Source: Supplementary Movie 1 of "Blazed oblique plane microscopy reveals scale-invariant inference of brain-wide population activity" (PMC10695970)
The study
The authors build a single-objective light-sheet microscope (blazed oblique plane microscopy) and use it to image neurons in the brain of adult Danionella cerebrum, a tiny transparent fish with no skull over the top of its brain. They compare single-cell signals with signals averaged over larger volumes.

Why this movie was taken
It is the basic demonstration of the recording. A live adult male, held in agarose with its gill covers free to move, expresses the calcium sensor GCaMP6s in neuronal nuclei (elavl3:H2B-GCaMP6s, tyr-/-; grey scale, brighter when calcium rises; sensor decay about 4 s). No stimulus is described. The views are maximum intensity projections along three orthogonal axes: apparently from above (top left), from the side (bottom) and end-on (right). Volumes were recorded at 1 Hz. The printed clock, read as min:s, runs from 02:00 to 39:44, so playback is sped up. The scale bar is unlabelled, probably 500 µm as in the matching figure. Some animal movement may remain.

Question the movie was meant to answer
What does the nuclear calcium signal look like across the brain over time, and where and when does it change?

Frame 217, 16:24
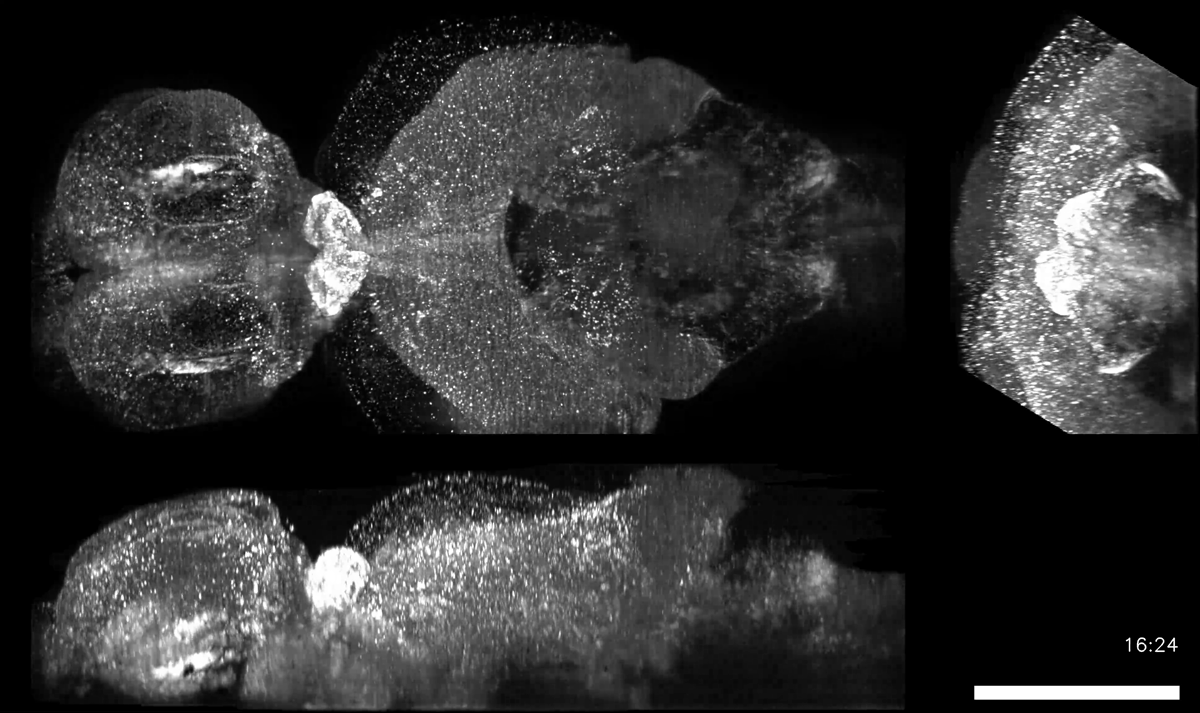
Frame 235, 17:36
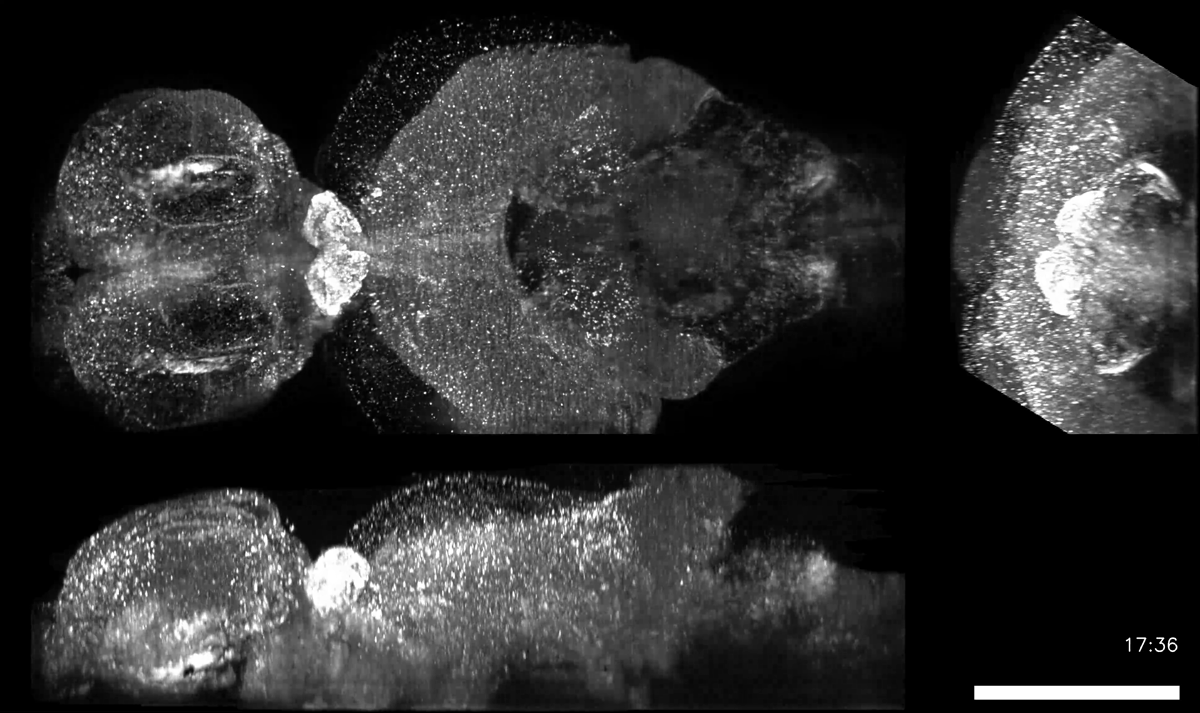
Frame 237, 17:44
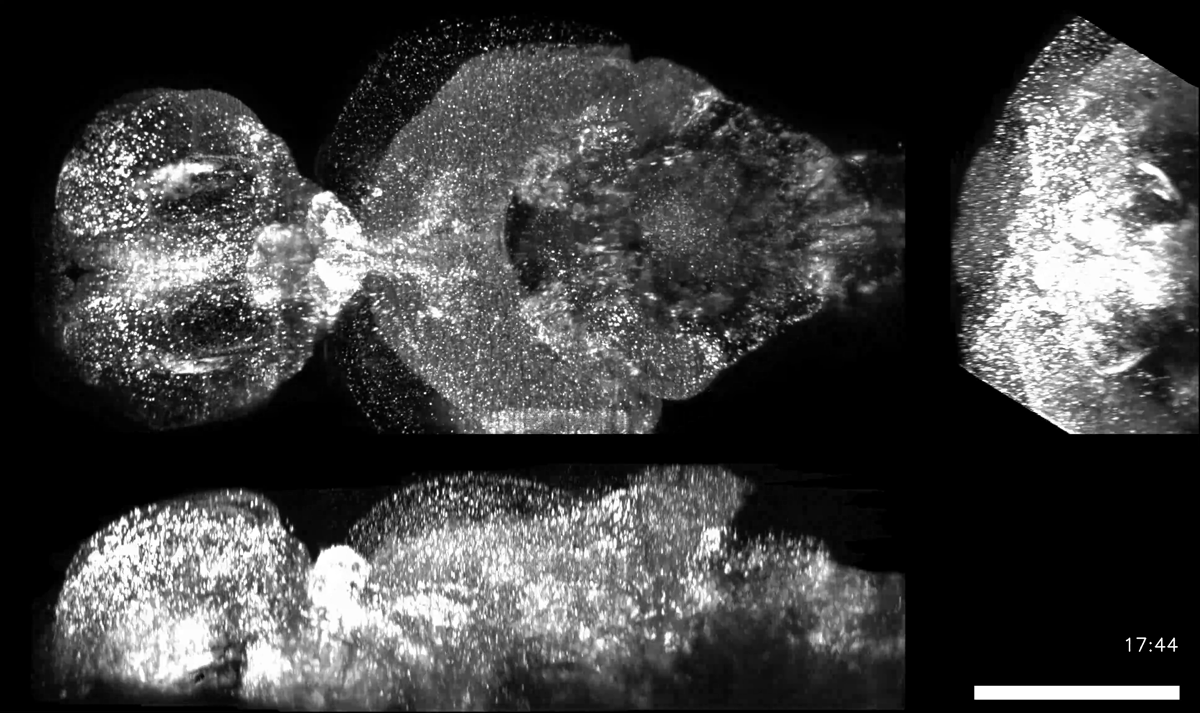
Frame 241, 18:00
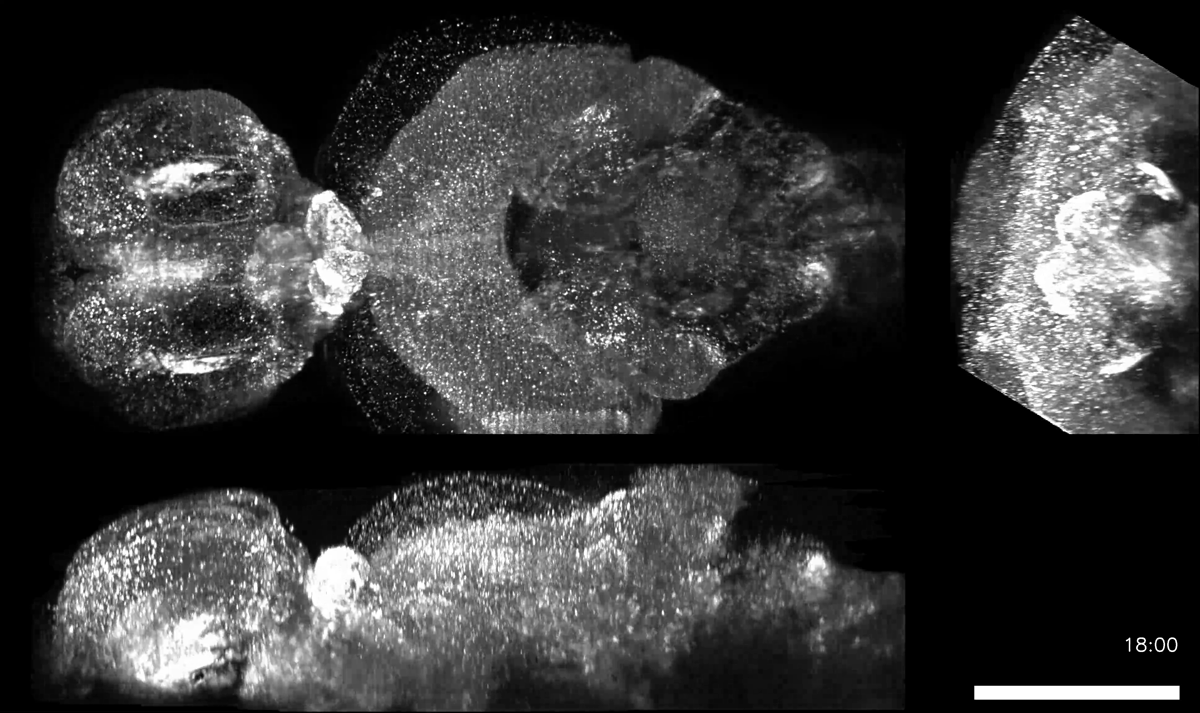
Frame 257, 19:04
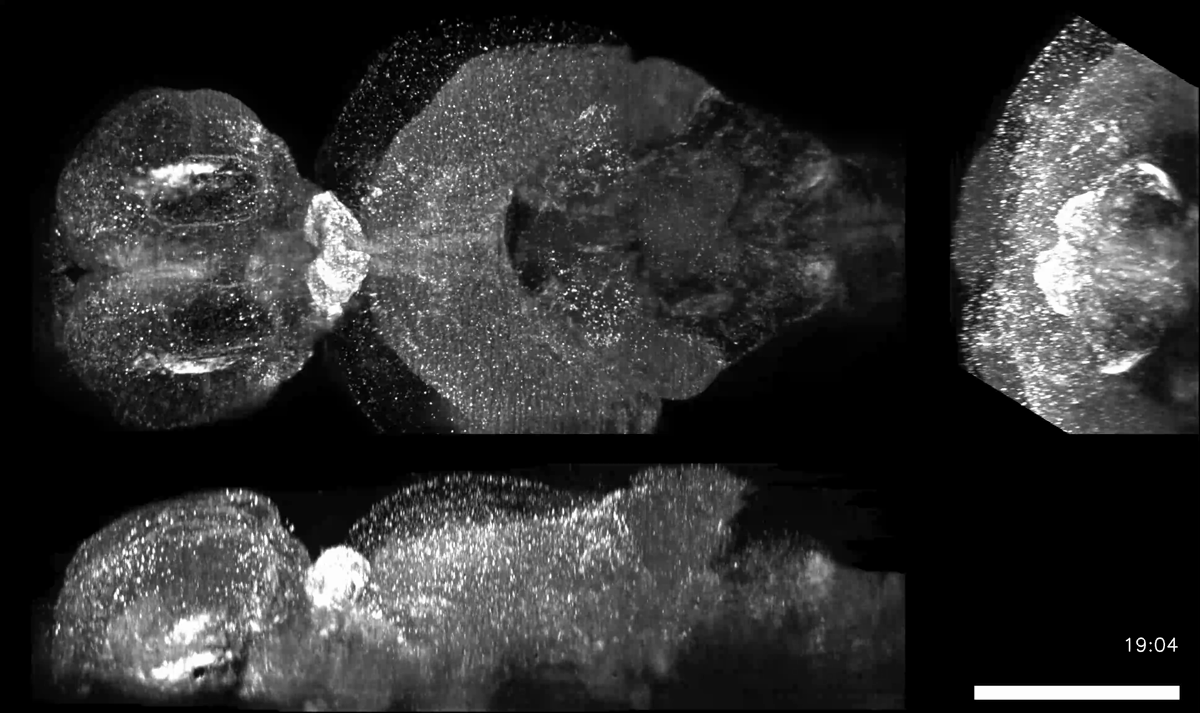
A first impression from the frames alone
Two opposed habenular populations switch in weak and strong events, with or without movement. Seen: the rim dims by about 10-25% while the centre brightens by 10-30% around 13:12, 17:44, 18:44, 27:12, 31:40 and 37:36, then both return to balance within roughly 20-60 s. At 13:12 the outlines are steady, so movement is an unlikely cause there. Bleaching is argued against by full rim recovery. Inference: rim cells are tonically active and suppressed during arousal-like events; a whole-habenula average would largely cancel this. Deeper cells projected through the centre could contribute to its brightening but not to rim dimming.

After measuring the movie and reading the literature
Habenula's shell dims as cells beneath brighten
In one resting adult glassfish, the bright outer shell of the habenula (a paired relay between forebrain and brainstem) dimmed nine times in 38 minutes, and all nine dips came with a brightening that lies mostly just beneath it and rises with spontaneous forebrain activity.

What cannot be tested here comes first. There are no depth-resolved nuclear traces, no calcium-independent channel, no behaviour and no second time-lapse. Whether shell cells stop firing, what they are, and why, stay open.

What is seen is firm for one fish. The habenula is a paired relay between forebrain and brainstem. Its outer shell dimmed nine times, and nine of nine dips overlapped a brightening of its centre; time-shifting one trace gave at most five. Masks set on one event predicted the other eight, with rim down 9-17% and centre up 11-35%. Both sides took part in nine of nine. An independent side-view rim mask fell in eight of eight held-out events. Masks from quiet frames did not reproduce this.

Ordinary causes fit poorly. The habenula shifted by 0.3 pixel or less around 13:12. Tectum immediately behind brightened in nine of nine. Dips recovered in 12-44 s, which excludes bleaching. Deeper light cannot lower a maximum projection. A purely local blood change is not excluded.

The reader's anatomy needs changing. The "centre" follows a patch beneath the habenular ball at r 0.95, still 0.87 with forebrain activity held constant and 0.76 in quiet frames; neighbouring patches do clearly worse. A depth stack shows shells dorsally and a separate active crescent beneath each. So this is probably shell against a deeper group, perhaps ventral habenula or dorsal thalamus. Saturation hides the ball's interior, so some core brightening may be real.

Several measurements go against a stronger reading. One hand-drawn band dips only about its noise level in four events. Shell dimming does not scale with event size, and the opposition is slight between events. Five small forebrain peaks produced no clear switch. Whole-habenula cancellation holds only for the weakest three events; large ones raise the mean by 5-8%. "Arousal" and "tonic" are inference.

The source paper does not discuss the habenula. Its raster and coupling scales hide decreases, and its supplementary figures show habenular anatomy or unlocated traces. The nearest paper I opened reports mixed positive and negative components in resting larval habenula. What is left as new is the shell-and-beneath opposition in spontaneous adult events. One likely closer paper could not be opened. The deciding test is single-nucleus traces by depth in the authors' six fish, with a calcium-independent nuclear reference.

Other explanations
(1) Movement: against, 0.3 px or less at 13:12, opposite signs in one organ, side-view agreement; tissue moves in large events and may add there. About 6%.
(2) Local blood volume or absorption over the shell: against, tectum immediately caudal brightens in 9 of 9 and telencephalon beside it in 8 of 9 (-1.6% at 11:20, within noise). A purely local change is not tested. About 11%.
(3) pH or display rescaling: against, other bright tissue (telencephalic crescents) rises in the 6 of 6 events measured. About 4%.
(4) Deep cells shining through: likely explains most of the centre but cannot dim the rim.
(5) Bleaching: baseline declines slowly, but dips recover within 12-44 s. Rejected.
(6) Two populations intermingled inside the dorsal habenula: not excluded; saturation hides the ball's interior.
(7) Seizure-like discharge or residual anaesthesia as the source of events: untested, and separate from the opposition.

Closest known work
NEAREST OPENED: PMC9450562 (passages read): resting larval zebrafish habenula, single cells, mixed positive and negative component loadings. Same: opposed cells in spontaneous habenular activity. Different: larvae; no brain-wide events or shell/deep layout in the passages read.
PMC5437413 (passages read): cites Amo 2014 for phasic ventral habenula activity to punishment; same direction for a ventral group, no dorsal fall in the passages read.
PMC12284069 (passages read): astroglia in zebrafish ventral habenula rise with spontaneous tail beats; different cell type.
PMC13376501 (passages read): raphe groups excited and inhibited in separate zones during locomotion; same kind of opposition, different nucleus.
PMC13736696 (passages read): adult Danionella imaging, no habenula hit.
PMC5670518 (abstract only): anterior thalamic nucleus linked to habenular light responses, a candidate deep group.
PMC8445323, on forebrain drive of ongoing habenular activity, could not be opened and may be closer.
LEFT AS NEW: bilateral dimming of the outer shell, time-locked to brightening beneath it, in spontaneous events of an adult fish.

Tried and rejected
Whole-nucleus cancellation: narrowed. The mean stays within 2% in the three weakest events (9:08, 11:20, 15:00) but reaches +8, +7, +5 and +7% for single frames at 17:44, 18:44, 27:12 and 31:40, and -4.5% at 13:12; with heavily saturated pixels left out it reaches +10%. My earlier "under 4%" was a three-frame mean.
Graded shell silencing: rejected, r 0.32, n = 9.
Switch at every forebrain fluctuation: rejected; 7:08, 16:20, 19:52, 21:32 and 35:04 had no clear switch.
Fixed rim delay: rejected; the rim minimum follows the centre peak in 7 of 9 events (4-12 s) and precedes it in 2; in the five-event average the rim is already down about 5% 12 s before the forebrain peak.
Side-view ball as a whole: does not dip (-1 to +6%); only its rim subset does.
Deep match as mere shared brain activity: rejected by control patches.
Mask selection: quiet-frame masks fail to reproduce it. End view: too overlapped.

